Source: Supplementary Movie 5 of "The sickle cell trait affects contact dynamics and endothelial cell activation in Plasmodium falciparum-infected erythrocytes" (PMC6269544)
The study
The authors perfuse infected human red blood cells, with normal haemoglobin (HbAA) or from sickle cell trait carriers (HbAS), through a flow chamber lined with human dermal microvascular endothelial cells. They film how single cells move at different parasite stages and compare this with computer simulations of deformable cells in flow.

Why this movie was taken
It is a label-free example of an HbAA red cell carrying a trophozoite-stage parasite (about 26 ± 6 h after invasion; strain FCR3, selected for binding to these endothelial cells), and stills from it are set beside a simulation. It is a single grey phase contrast panel with no fluorescent marker. The description does not name the surface, but in the paper's flow assays it is a confluent endothelial monolayer. Wall shear stress 0.03 Pa. Scale bar 20 µm. There are 164 frames; no clock is printed and the frame interval for this movie is not stated.

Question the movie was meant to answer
How does an infected red cell at this stage move along the surface under flow, and do its orientation and outline change as it travels?

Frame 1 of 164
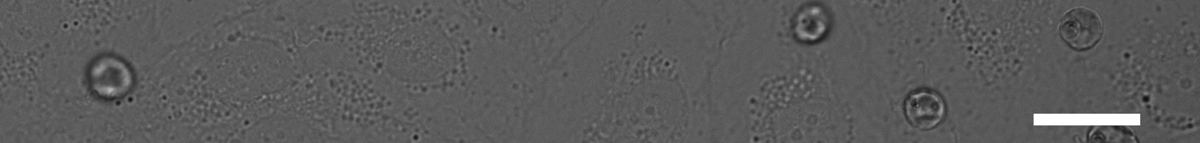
The system is a model of a small blood vessel wall: a living sheet of human dermal endothelial cells with red cells above it in flow. The endothelium shows as thin, spread cells, with clusters of granules around pale oval areas that are probably nuclei. Several red cells lie over it, roughly 7–9 µm across and nearly circular in outline, as expected of discs seen face-on or of more rounded cells.

In other work, a trophozoite is known to export proteins that stiffen the host membrane skeleton and build knobs displaying the adhesin PfEMP1, which binds endothelial receptors such as CD36 and ICAM-1. Flow pushes and turns the cell while these bonds form at its front and break at its rear, so it can travel along the wall rather than being swept away. Sequestration in small vessels keeps the parasite from being cleared in the spleen. The movie asks whether a cell that is still partly deformable flips, rolls or slides.

One red cell contains dark, compact structures inside a bright rim, possibly parasite and haemozoin pigment, while another looks flatter and more textured, perhaps closely attached. A single frame cannot show which cells are bound, moving or infected.

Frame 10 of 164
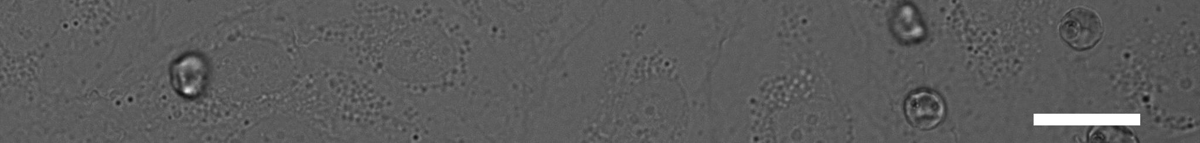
The flow is turning one red cell over as it carries it downstream. That cell travels about 15 µm, nearly two of its own diameters. Its outline narrows from a near-circular disc through an oval and a crescent at frame 7 to a slim, slightly bent bar at frame 8, then broadens again by frame 10. The long axis across the flow stays near 8 µm, which fits a dished disc tipping onto its edge and going over: a flip, probably with some bending of the membrane. Its advance is slightly slower as it tips up and faster just after, perhaps because it pivots on a contact, though free tumbling near the wall would look similar.

The second moving cell covers about 18 µm at a steadier pace, and its outline also changes. The cell with dark inclusions and the flatter, textured one stay in place, so both are probably firmly bound to the endothelium. The flatter one encloses a compact round body, possibly a parasite. Whether the flipping cell is infected or bound remains unclear.

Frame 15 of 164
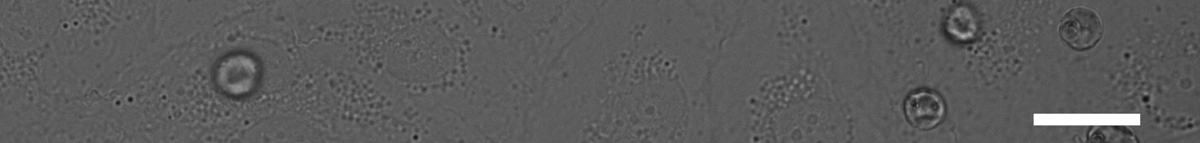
The flow is finishing the flip of the upstream red cell, laying it back face-on. Its narrow, dented outline opens steadily and by frames 13–15 is nearly circular, about 8–9 µm across, with a darker centre inside a brighter rim. That centre is probably the dimple of the disc, though a parasite cannot be excluded. Recovery of this outline suggests turning plus reversible bending, so the membrane skeleton remains elastic.

This cell advances about 9 µm, from roughly 1.4 µm per frame at first to about 2 µm once face-on. A brief contact may have held it back while it turned, then let go. It could instead have risen into faster fluid, since its rim blurs, but focus alone cannot show its height.

The second moving cell keeps about 2 µm per frame while its angular, almost triangular outline opens into a rounder ring, so it too is turning or unfolding. The two stationary cells remain in place, supporting firm attachment.

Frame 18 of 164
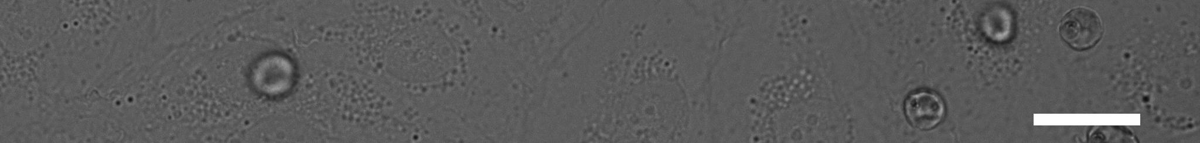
The upstream red cell is in the quiet part of its turning cycle, carried along face-on without visibly flipping. Its outline stays close to a circle about 8–9 µm across, and its darker centre persists, although the bright rim around it is uneven, so the disc may be slightly tilted or dented. In shear flow, disc-like cells are known to turn slowly while lying flat and quickly while passing through edge-on, which could explain this pause after the faster flip. The cell advances about 6.5 µm at a nearly even 2.2 µm per frame, with no stop or jerk. Any bonds to the endothelium must therefore be brief or weak, or absent.

The second moving cell keeps almost the same pace but changes more inside: it opens into a ring at frames 16–17, and by frame 18 its dark centre is drawing out across the flow while its outline keeps its width. It may be starting to tip, but turning and bending cannot be separated here. The two stationary cells still resist the flow.

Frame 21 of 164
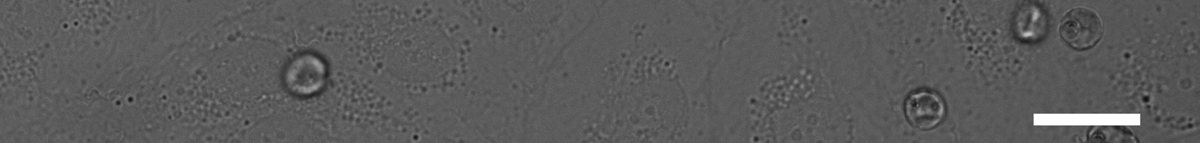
The flow keeps the upstream red cell in its face-on phase while the second one tilts or folds. The upstream cell advances about 6 µm at a steady 2 µm per frame and stays near-circular. Its bright rim remains broken on the downstream side, which fits a dimple tilted or dented toward the front, perhaps the start of the next turn. A small speck appears in its centre by frame 21, but the speck holds its place on the endothelium as the cell passes over it. It is therefore endothelial material seen through the cell, not parasite pigment.

The second cell covers about the same distance. Its overall outline hardly narrows, but its ring closes into a slanted bright band split by a dark slit, probably a dished disc turning with some folding. Similar speeds despite different orientations argue against either being strongly held by bonds. It now nears the flatter, stationary cell, without visible contact.

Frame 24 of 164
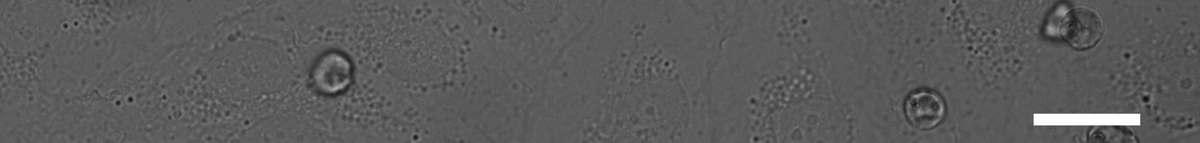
The flow is starting to turn the upstream red cell out of its face-on phase, while it carries the second cell onto the stationary, flatter one. The upstream cell advances about 5 µm, at roughly 1.7 µm per frame, slightly slower than before. It narrows a little along the flow, and the dark area inside it shifts toward the front and becomes split by a paler strip. A dished disc beginning to tip or buckle would look like this, or a parasite in the front half may be coming into view. The endothelial speck now emerges behind the cell, confirming that it belongs to the layer below.

The second cell has become an angular wedge, probably a tilted or folded disc, though it does not thin to a bar. From frame 23 it overlaps the stationary cell, whose circular outline and inner body stay visible and unmoved. The mobile cell is therefore probably riding over it, though contact cannot be judged from this view. It has not stopped, so nothing yet shows that the two stick together.

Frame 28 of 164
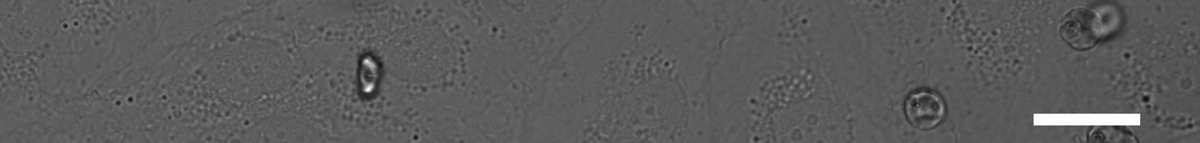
The flow is flipping the upstream red cell onto its edge again, confirming that the slight tilt was the start of a turn. Its rear edge swings forward, fastest between frames 26 and 28, while its front edge advances more slowly. The cell passes through a crescent at frame 27 to its narrowest view, a slim oval, at frame 28; its length across the flow barely changes. Drag on the upper part of the cell, with friction or brief bonds near its front, could do this, but free tumbling remains possible. A compact dark body sits in the front half as the cell tips and remains visible between its bright ends at frame 28. It may be the parasite, because a dimple should largely vanish edge-on.

Edge-on views at frames 8 and 28 suggest a half-turn with about 37 µm of travel, more than a disc pivoting without slip would cover, so it is not rolling with a firm grip.

The second cell clears the stationary one at just over 2 µm per frame, blurred and reopening into a ring. It probably passed above, without lasting adhesion; the stationary cell stays anchored.

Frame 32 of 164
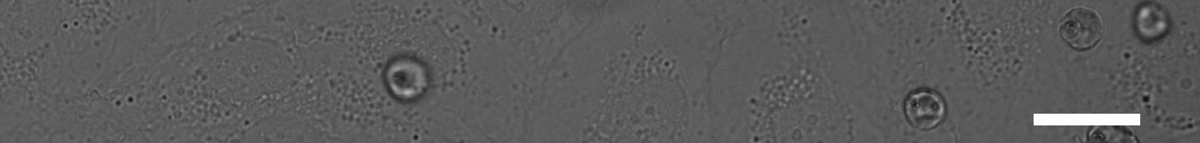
The flow is completing the upstream red cell's second flip, laying it down on its other face. The roles of its edges have swapped since the tip-up: the front edge now swings forward at about 2.6 µm per frame at first, while the rear lags near 1 µm and then speeds up. The cell widens along the flow from about 4 to 8 µm, mostly by frame 30. The front is blurrier than the rear, which fits a leading edge that is still raised and falling forward. A compact dark body, in the front half before the turn, is now near the rear and is sharpest at frames 29–31. It is probably the parasite carried round by the turn, although a tilted dimple could add to the dark area.

Repeating the fast edge-on phase and regaining a near-circular outline supports periodic flipping by an elastic disc. Its centre keeps moving at about 1.8 µm per frame, so no lasting bond holds it.

The second cell moves faster, about 2.3 µm per frame, and is more blurred, probably higher in the flow. The stationary cell it crossed is unmoved and unchanged.

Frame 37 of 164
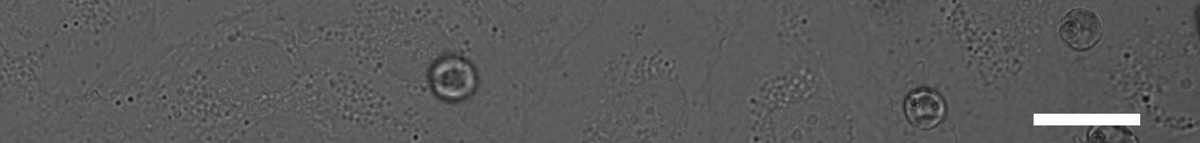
The flow is carrying the upstream red cell through another face-on phase, with its second flip now complete. The cell advances about 9 µm at a steady 1.8 µm per frame while its outline stays near-circular, about 8 µm across. Its dark patch, first near the rear, spreads to the centre by frames 34–35, as a dimple would when the disc settles flat. Dark dots that then appear inside are at least partly endothelial granules seen through the cell, because the same granules reappear behind it.

The bright rim now has a gap at the rear, whereas the previous face-on phase had it at the front. A half-turn would carry a fixed dent, or perhaps the parasite, in just this way, so the cell is probably flipping as a whole body. A slight opposite tilt could also explain the gap.

The second cell goes from oval to angular and notched as it leaves the field, probably folding or turning. The stationary cells remain anchored.

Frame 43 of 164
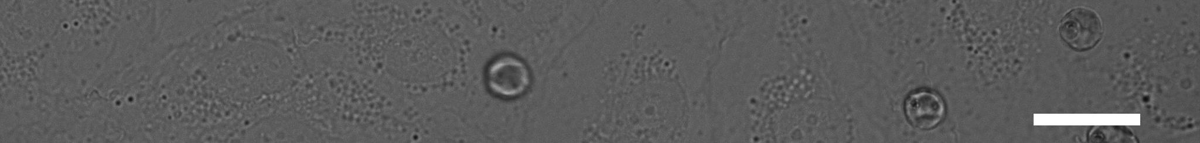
The flow keeps the upstream red cell in its slow, face-on phase, with no sign yet of a third tip-up. The cell advances about 10 µm, at 1.5–2 µm per frame without a stop, and its outline stays nearly circular. It has now lain flat for about ten frames, close to the length of the previous face-on phase, which fits a repeating flip in shear.

The dark dots seen inside it at frame 37 are largely left behind on the endothelium as granules. One smudge just inside the rear gap in the rim, however, travels with the cell over frames 39–42 and crosses endothelium that proves free of granules there. It therefore belongs to the red cell: possibly the parasite with its pigment, or a fold or dent in the membrane. Its nearly fixed position beside the gap argues against marked circulation of membrane or contents during this phase.

The second mobile cell has gone, and the stationary cells stay anchored.

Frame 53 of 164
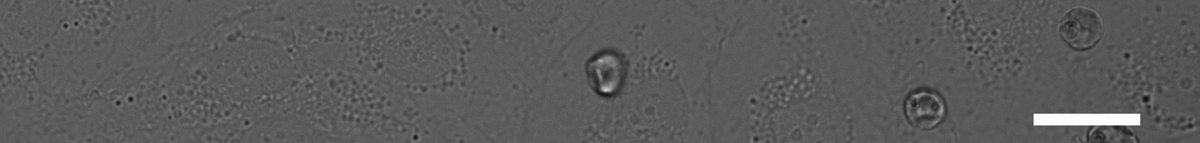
The flow flips the upstream red cell a third time, after about fifteen frames of lying nearly flat. The rear edge again swings up and over, at about 2.6 µm per frame between frames 50 and 51, while the front advances more slowly; their roles then reverse as the cell comes down. It narrows from about 8.5 to under 5 µm, dimple facing downstream, and has mostly reopened by frame 53. The narrowest views, at frames 8, 28 and 51, point to a recurring but not strictly regular flip. The body is bent and oblique at frame 51 and angular at frame 53, so some membrane bending probably accompanies the turn.

The rim is now thin at the front before tipping, although its gap lay at the rear earlier in this same face-on phase. This favours changing tilt over the fixed dent I preferred at frame 37. Unlike in the second flip, no dark body can be picked out edge-on. If the rear smudge was the parasite, it may have gone over the top, out of focus.

The cell's centre keeps moving at about 1.9 µm per frame, so any bonds are brief. The stationary cells stay anchored.

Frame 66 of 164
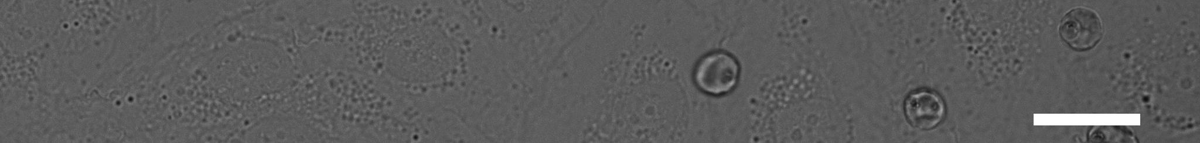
The red cell has recovered from its third flip and is now meeting more resistance at the endothelial surface. By frame 57 the slanted, fold-like band inside it has gone and the outline has opened from about 7 to nearly 9 µm, again showing elastic recovery. The cell then lies face-on at about 2 µm per frame. Between frames 60 and 63 it slows abruptly to about 1 µm per frame and stays slow.

This slowing differs from the tip-ups: both edges slow together and the outline stays round. It occurs near a thin line in the monolayer, possibly a cell border, and the cell's rim and contents look sharper from about frame 62, as if it has settled closer to the endothelium. More PfEMP1–receptor bonds, or closer contact with raised endothelium, could add this drag. A drop in flow cannot be excluded in this stretch alone, as no other cell passes clearly. Movement never stops, so any bonds still turn over.

The dots seen inside at frame 57 are mostly endothelial granules, but a dark patch near the front travels with the cell over frames 62–66 and gains texture, so it is probably the parasite. The stationary cells stay anchored.

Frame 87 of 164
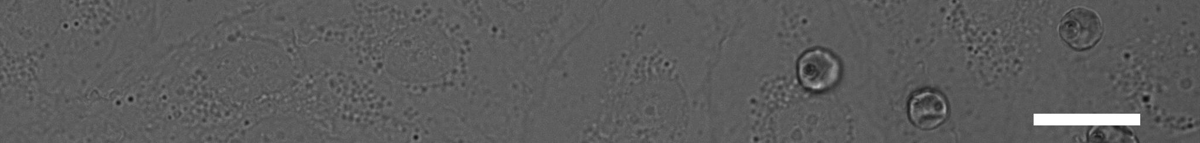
The flow flips the red cell a fourth time, and a compact, textured dark body inside it rides with the turn. This body lies near the front until about frame 76, stays visible in the narrow, bent cell at frames 77–80, and sits near the rear by frames 83–87. It is therefore most likely the trophozoite with its pigment, so the cell is infected. The swap from front to rear repeats that of the second flip and fits the cell turning over as a whole, with reversible bending.

The cell still advances at only about 0.9 µm per frame, and this flip takes roughly 14 frames, against about 8 for the second. The flow has not slowed to match. Out-of-focus blood cells passing overhead from frames 68 and 79 travel at about 21–22 µm per frame, as one did from frame 20, although their heights are unknown. Extra bonds or closer contact at the surface therefore explain the slower travel and turning better than weaker flow.

The stationary cell with dark inclusions slips about half a micrometre downstream around frames 82–85, and its dark granular inclusion fades as it does so. It probably rocked as some bonds gave way; the flatter one stays anchored.

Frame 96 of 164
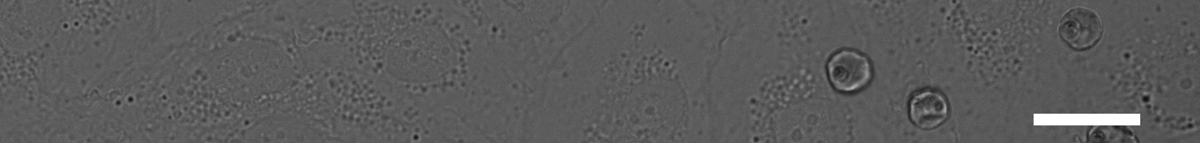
The infected red cell is again in its slow, face-on phase, gliding over the endothelium with no visible flip. It advances about 5.5 µm, easing from roughly 0.7 to 0.6 µm per frame, without a stop or jerk. The trophozoite keeps its place near the rear edge, and a bright stretch of the lateral rim also holds its position. The cell is therefore not spinning in its plane, and neither its contents nor its membrane visibly circulates. The outline stays near-circular but faceted, perhaps because a membrane skeleton stiffened by the parasite buckles slightly.

The pace has fallen below that before the last flip, yet the third and fourth flips were separated by roughly the same distance as earlier ones, about 37 µm. Travel and turning have slowed in proportion. As the last blood cell overhead, leaving near frame 89, was still moving at full pace, drag from brief bonds or close contact is a likelier brake than weaker flow.

The stationary cell with dark inclusions does not slip again abruptly, but it still creeps by about 0.1 µm, so its hold may be slowly yielding. The flatter one remains anchored.

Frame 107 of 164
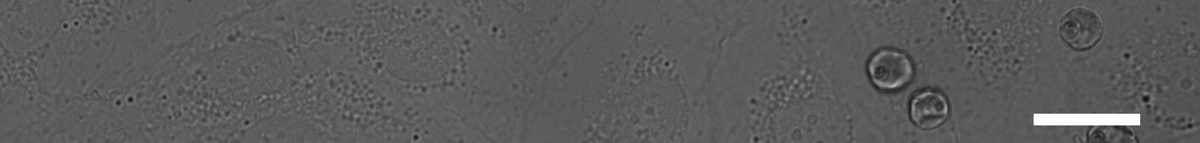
The infected red cell keeps gliding face-on, with no new flip, and now draws alongside the firmly held red cell. It advances about 7–8 µm without stopping, quickening slightly from roughly 0.6 to 0.8 µm per frame. The deceleration has therefore ended. Two out-of-focus blood cells passing overhead from frames 98 and 102 move at about 20–22 µm per frame, no faster than earlier ones, so fewer bonds or looser contact with the endothelium fit better than a recovery in flow.

The trophozoite stays beside the rear edge and the bright stretch of rim keeps its position, again arguing against spinning or circulating membrane. The faceted outline also persists, so it is probably a stable feature of this cell in this orientation rather than passing buckling. The cell has travelled only about 20 µm since its last edge-on view, so a fifth flip is not yet due if the earlier spacing holds.

The two cells' margins come within about 2 µm, yet the mobile cell is hardly deflected and the held one shows only the same slow creep as before, so no contact or clumping is evident.

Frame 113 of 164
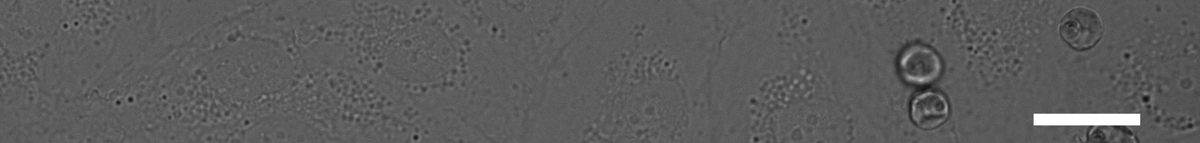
The infected red cell passes the firmly held cell closely and may be starting to lift its parasite-bearing rear. It advances about 5.5 µm, quickening from roughly 0.75 to 1.1 µm per frame, so the earlier modest recovery of speed continues. The blood cell still crossing overhead until about frame 112 holds a constant pace. Looser bonds, or the cell rising into faster fluid, are therefore likelier than a rise in flow.

The trophozoite stays in the rear half but loses its sharp texture by frames 112–113, when a gap opens in the rear rim beside it. A rear rising out of focus would look like this, and so would the whole cell lifting. The outline remains round, so no flip has occurred.

The cell also drifts steadily sideways by about 1.1 µm, away from its neighbour, even as their margins come together at frame 113. It is probably being nudged around the obstacle by displaced fluid or contact. The neighbour is not displaced and the mobile cell does not slow, so nothing suggests that they adhere.

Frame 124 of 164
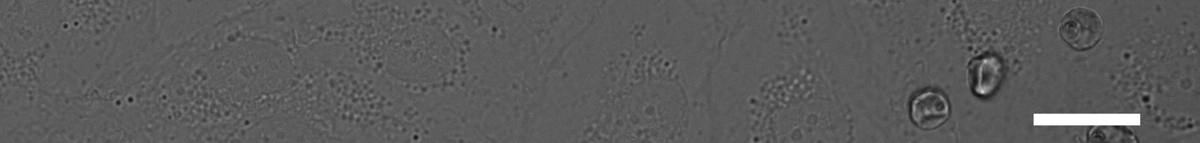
The flow flips the infected red cell a fifth time as it clears the firmly held cell, confirming that the rear was lifting at frame 113. From frame 117 the rear advances at about 1.2–1.3 µm per frame while the front slows to nearly 0.5. The cell stands edge-on at frames 121–122 as a slightly bent, dumbbell-like profile, so it keeps a thinner centre and thick rim despite the parasite. The roles then reverse: the rear lags, the front falls forward and the outline begins to reopen. The trophozoite cannot be followed reliably through the turn. As it lay in the rising rear, it probably went over the top, out of focus.

This edge-on view comes about 36 µm after the last, close to earlier spacing despite changed speed. Turning therefore still scales with travel. Under steady flow, a freely tumbling cell should turn at a steady rate, so surface drag probably slows both together.

The cell averages about 1.2 µm per frame and drifts back sideways by about 2 µm once past its neighbour. Fluid closing in behind the obstacle probably carries it there; the neighbour stays held and does not capture it.

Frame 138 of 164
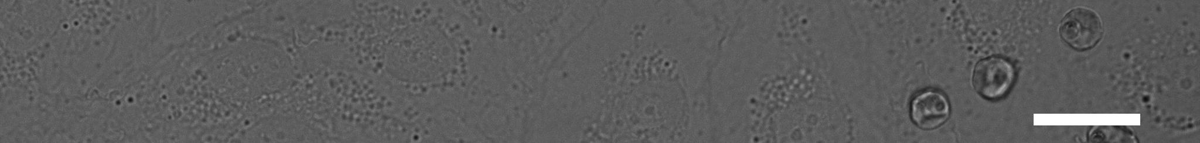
The infected red cell stops on the endothelium before completing its fifth fall, the first true halt in its journey. The front still drops forward by about 1.1 µm between frames 124 and 126 while the rear barely moves; both then creep to a near stop by about frame 133 and hold their place beside the endothelial granules. The cell has widened along the flow from about 6 to 7.5 µm, but stays faceted rather than circular, so it is probably still tilted or slightly bent.

Fluid keeps moving meanwhile: faint out-of-focus shadows, probably blood cells far above, cross at about 27–28 µm per frame from frames 125 and 137. A halt in flow therefore cannot explain the stop. PfEMP1 bonds now lasting long enough to resist drag, perhaps as the descending face brings more knobs into contact, are likelier. Catching on the uneven endothelium is also possible. The dark centre, dimple or trophozoite, also becomes nearly fixed, so neither membrane nor contents visibly circulates. The other held cells barely shift.

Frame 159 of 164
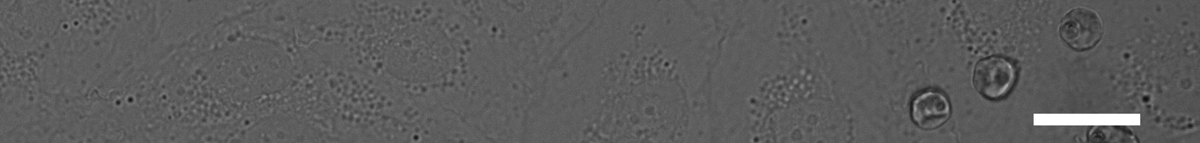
The infected red cell is now held firmly on the endothelium while fluid still flows over it. A faint, broad shadow, probably a blood cell well above the focal plane, sweeps downstream from frame 142 at about 11.5 µm per frame, and fainter, faster ones pass too. A similar slow shadow crossed at 11.3 µm per frame between frames 23 and 41, while this cell was still travelling at nearly 2 µm per frame. Unless the two passed at very different heights, the flow has hardly weakened.

Through this passage the infected cell keeps its faceted, incompletely reopened outline and its dark centre. It shifts downstream by only about 0.2 µm, mostly around frames 146–154, with a slight change in its inner contrast, perhaps as it settles or a few bonds give way. It neither completes its fall nor starts another flip. Adhesion is therefore the likelier cause: probably enough PfEMP1–receptor bonds share the load that broken ones are replaced before the cell lets go. Physical catching on the uneven endothelium is also possible. The cell with dark inclusions creeps by about 0.1 µm; the flat one stays put.

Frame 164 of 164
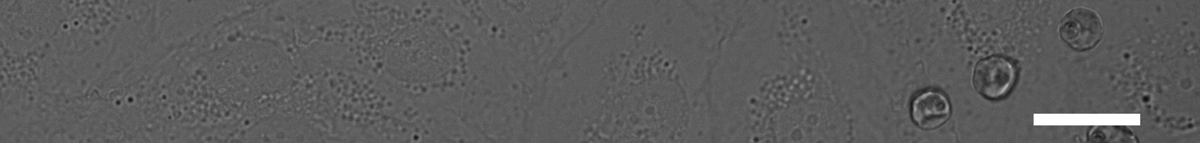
The infected red cell ends the movie still arrested on the endothelium, with no visible change over these last frames. It has now stayed beside the same granules for about thirty frames, shifting only about 0.3 µm, still faceted and with its dark centre nearly fixed. That persistence fits a load shared among several PfEMP1–receptor bonds, though the bonds cannot be seen and catching on the surface is not excluded. In other work, infected cells rolled only on CD36 and bound ICAM-1 without rolling (PMC7066226), so a switch from moving to static contact could reflect which receptors are engaged, but nothing here reports that.

Over the whole movie, this trophozoite-stage cell travelled mainly by flipping: five edge-on turns, 36–41 µm apart, separated by face-on glides. Its outline repeatedly narrowed, bent and recovered, so the membrane skeleton probably remained elastic despite the parasite. Too few turns for its distance, and no visible membrane circulation, argue against rolling with a firm grip or tank-treading, until the final arrest.

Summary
The endothelium stands in for a small-vessel wall. Flow drives an infected red cell along it, while PfEMP1 bonds, known from other work but invisible here, may resist. The tracked cell travelled about 167 µm. It flipped through edge-on near frames 8, 28, 51, 79 and 122, with face-on glides between. Its outline narrowed, bent and recovered, so its membrane probably remained elastic. A dark body carried from front to rear through the second and fourth turns is most likely the trophozoite.

The cell advanced at about 2 µm per frame until frame 60, slowed abruptly to about 1, eased to about 0.6 by frame 96, then recovered to about 1.2. It passed a held cell around frames 107–117 without being captured, and arrested by about frame 133, before its fifth flip was complete. Out-of-focus blood cells overhead kept about 20–22 µm per frame from frame 20 to 112, and others were still moving after the arrest, so flow did not fall in step with the cell. Adhesion or closer surface contact is the likelier cause. A second mobile cell turned or folded, crossed a flat held cell and left by frame 37. The flat cell stayed put; the one with dark inclusions shifted by about 1 µm.

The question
The cell moved mainly by flipping, and both orientation and outline changed repeatedly: near-circular (frames 15, 37), a slim bar or oval (8, 28), bent (51–53), and dumbbell-like (122). The rear edge swung over the front, then the roles reversed (frames 26–32, 117–124). Each half-turn took about 36–41 µm of travel, too much for rolling without slip, and the parasite's steady position during a glide (frames 87–107) argues against tank-treading. By contrast, the schizont-stage cell in Supplementary Movie 6 keeps a nearly constant outline as it travels.

The movie answers the question clearly for this cell's motion, but only partly for the mechanism. One view cannot fully separate tilt from bending or show height and bonds, and one cell cannot represent the whole stage.

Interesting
First, travel per half-turn stayed near 37 µm although speed varied about threefold under apparently steady flow. Time per half-turn rose from about 20 to 42 frames. A freely tumbling cell should keep its turning rate, so contact with the surface probably brakes sliding and turning together. I am moderately confident, from only five flips. Varying shear stress and blocking CD36 or ICAM-1, with free beads at known heights, would test this.

Second, the cell slowed within about three frames after frame 60, near a possible cell border, and looked sharper as if closer to the endothelium; it later arrested midway through its fall. Receptor density or surface height may vary locally, or its descending face may have engaged more knobs. Confidence that the cause is local is fair, because overhead cells did not slow, but which local cause is unknown. Receptor and junction staining, interference reflection imaging, and repeated passes over the same site would help.

Third, the held cell with dark inclusions slipped about 0.5 µm around frames 82–85, with its inner dark structures altered, then crept to about 1.1 µm by the end. It may have rocked on its bonds. The shift is certain, its cause is not. Tracking labelled membrane and pigment under stepped flow could separate rocking from internal movement.

